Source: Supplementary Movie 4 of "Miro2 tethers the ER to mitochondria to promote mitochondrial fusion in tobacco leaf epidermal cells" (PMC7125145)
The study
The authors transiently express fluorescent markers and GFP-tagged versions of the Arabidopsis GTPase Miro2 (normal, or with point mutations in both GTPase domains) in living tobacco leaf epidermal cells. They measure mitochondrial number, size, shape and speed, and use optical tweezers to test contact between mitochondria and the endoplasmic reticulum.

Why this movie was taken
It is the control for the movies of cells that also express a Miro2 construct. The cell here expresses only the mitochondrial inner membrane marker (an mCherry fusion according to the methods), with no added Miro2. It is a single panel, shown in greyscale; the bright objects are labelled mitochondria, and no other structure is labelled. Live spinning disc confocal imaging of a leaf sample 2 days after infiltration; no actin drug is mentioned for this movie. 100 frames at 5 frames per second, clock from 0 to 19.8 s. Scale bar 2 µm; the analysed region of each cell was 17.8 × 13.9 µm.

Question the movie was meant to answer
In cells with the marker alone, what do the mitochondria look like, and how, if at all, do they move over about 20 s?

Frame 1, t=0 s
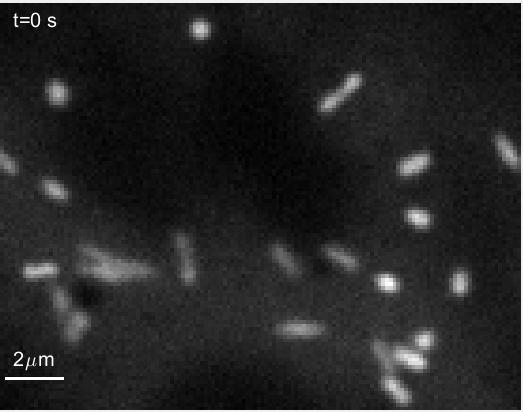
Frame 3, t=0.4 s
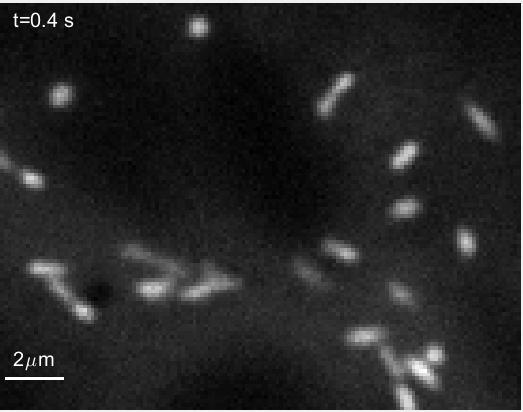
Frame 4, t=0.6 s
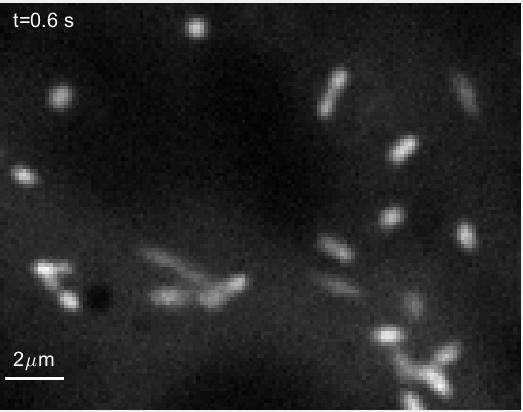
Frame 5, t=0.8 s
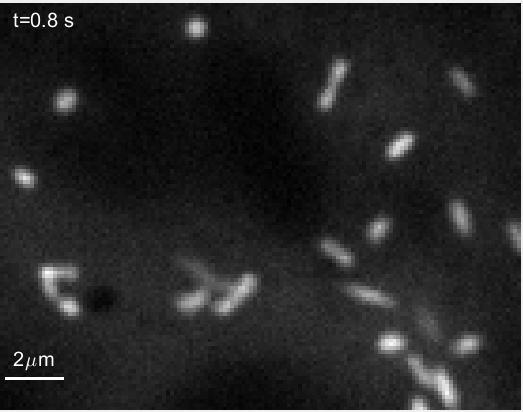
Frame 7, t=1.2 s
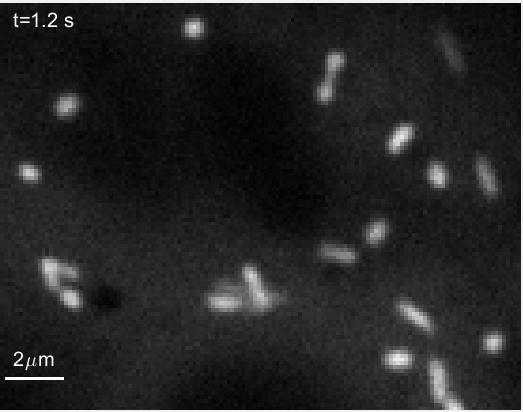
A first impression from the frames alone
Out-and-back excursion: a mitochondrion leaves, retraces its path and parks near its start. Seen: this organelle creeps toward the hooked group, covering roughly 3 µm by about 4.2 s. It turns around, returns along nearly the same line by about 8 s, then hardly moves for the rest of the movie. The notes recorded pieces of this as barely moving or backing up, not as one round trip. Nearby rods run the other way during the return, so sample drift is unlikely. Inference: plant myosin XI moves one way on an actin filament, so retracing implies one of three things: an elastic tether pulling it back, a bundle of mixed polarity, or a local reversal of flow. Ending near the start makes an elastic home anchor worth testing.

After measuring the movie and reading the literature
A leaf-cell mitochondrion goes out and back
In a single control leaf cell, one small mitochondrion travelled about 3 µm in jerky bursts, turned around, came back on a nearly parallel path and stopped about 1 µm beyond its starting point, which fits ordinary stop, go and reverse traffic better than a spring pulling it home, although the cause was not tested.

A leaf epidermal mitochondrion is expected to move in bursts along actin, pausing and sometimes turning. The question is whether one small oval organelle did more than that, being pulled back to a home site. The tests that would decide this, actin polarity and ER imaging, cannot be run on a one-channel movie, so the cause stays untested.

The round trip is real, for one organelle in one cell. A single unambiguous track covers all 100 frames, with no rival object within 41 px and a largest step of 24.5 px. The organelle left (57,93), reached a point 2.95 µm away at 4.8 s, and came back past the level of its start by about 7.4 s. Neither neighbours nor haze made the same trip, so stage drift is excluded. It is the only such trip over 2.5 µm among 13 moving tracks.

Three details change on measurement. The motion is not a creep but bursts of up to 4.2 µm/s separated by near stops. The return runs 0.22-0.52 µm to one side of the outward path, against 0.04 µm jitter at rest. And it does not park at home: it settles 1.0-1.2 µm away, beyond the start, then moves only 0.27 µm net in 10.6 s. The start was not a rest point either.

These details count against an elastic home anchor. A recoil should slow steadily; instead a decelerating stroke of 1.28 µm is followed by a pause and a second run that accelerates until frame 35. Some measurements lean the other way: one exponential, though poor, beats a straight line (rms 0.20 against 0.28 µm), and the first stroke alone resembles a relaxation (time constant 0.26 s) that starts as a neighbouring rod departs the opposite way. Over 28 fast bursts, however, sharp onset then slowing was no commoner than the reverse. Brief recoil is not excluded.

The simplest reading is ordinary stop-and-go transport with a switch of direction, perhaps to a neighbouring filament; two nearby rods moved in opposite directions. A second object here came part-way back and the KKVV movie has smaller excursions of about 1.3 µm. But no trip this large appeared among 15 moving tracks in the three Miro2 movies, and WT and SSNN showed no reversals at all, so no general rule is claimed.

In the passages read, the source paper reports only mean speeds; Fig. 2a appears to show this cell at frame 1 without comment. The nearest paper saw 11 mitochondria reverse on straight actin cables in one 16 s root hair movie. What is new is only one measured example in a tobacco leaf cell.

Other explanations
(1) Elastic pull to a fixed home anchor for the whole trip (about 7%). For: came back to the neighbourhood and parked; exponential beats linear. Against: the second stroke accelerates, the end point is about 1 µm past the start, and the start was not a rest point, as it was already moving in frames 1-10.
(2) Elastic contribution to the first return stroke only (about 15%). For: axis steps of 0.69, 0.37, 0.17 and 0.05 µm fit a 1.3 µm relaxation with time constant 0.26 s; it begins as a rod 1.4-1.6 µm away leaves the opposite way. Against: six points, three fitted parameters; sharp onset then slowing was no commoner than the reverse over 28 bursts in this movie (fraction 0.50; other movies have 3, 9 and 6 bursts, too few). That test pools all bursts, so it cannot exclude recoil in one.
(3) Local flow, shifting strand, or a moving or bending actin bundle carrying the organelle (about 13%). For: the haze border moved roughly 1 µm over frames 1-24, and one neighbour correlated +0.47 with it (n=38 steps). Against: the border shift was not out-and-back and went to the side opposite the return offset; haze did not follow the strokes. A narrow stream or bundle is not excluded.
(4) Identity swap, stage drift or focus change (under 3%): excluded by the track and neighbours.
The rest is unassigned.

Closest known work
Nearest: PMC3953408 (opened): Arabidopsis root hairs; in a 16 s movie 11 mitochondria reversed on straight F-actin cables, 12 reversed with no obvious bundle, 19 turned around on loops. Same: mitochondria reversing within seconds. Differs: root hair sub-apex, actin imaged, no comparison of outward and return paths in passages read. Left as new: only this one measured round trip in a tobacco leaf cell, with its offset and overshoot.
PMC13680970 (opened): N. benthamiana leaf epidermis; mitochondrial tracks split into linear runs and wiggling pauses. Same tissue type and motion. Differs: no reversal measure in passages read.
PMC13012880 (opened): Arabidopsis; cumulative distance includes oscillatory movement. No round trips described in passages read.
PMC7935954 (opened): directional movement against slow, short-range wiggling in mesophyll. Differs: no bursts like these.
PMC4809892 (opened): optical tweezer review; organelles collide, move in unison and separate. No spontaneous return to an anchor in passages read.
PMC5853478 (abstract only): Golgi-ER tethering.

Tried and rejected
Single-exponential recoil for the whole return: poor, though better than a line. Joint drift or flow: no shared round trip found; haze matching over more than about 1 s is uninformative. Sweeping cytoplasmic edge: moves one way only. Automatic round-trip count: 5 hits in this movie including the target. Of the other four, one (start 372,176; mean area 5536 px²) is a merged cluster; one (start 99,366) begins with a 26 px link jump and is unsafe; one (start 433,375) is a bend of about 1.1 µm; one (frames 25-36-56, 2.3 µm, miss 0.71 µm) looks continuous by eye. So no rate is claimed. Burst shape: no recoil asymmetry. Reversal windows were not recounted per organelle. Supplementary movies 2 and 3 were not opened (latrunculin B).

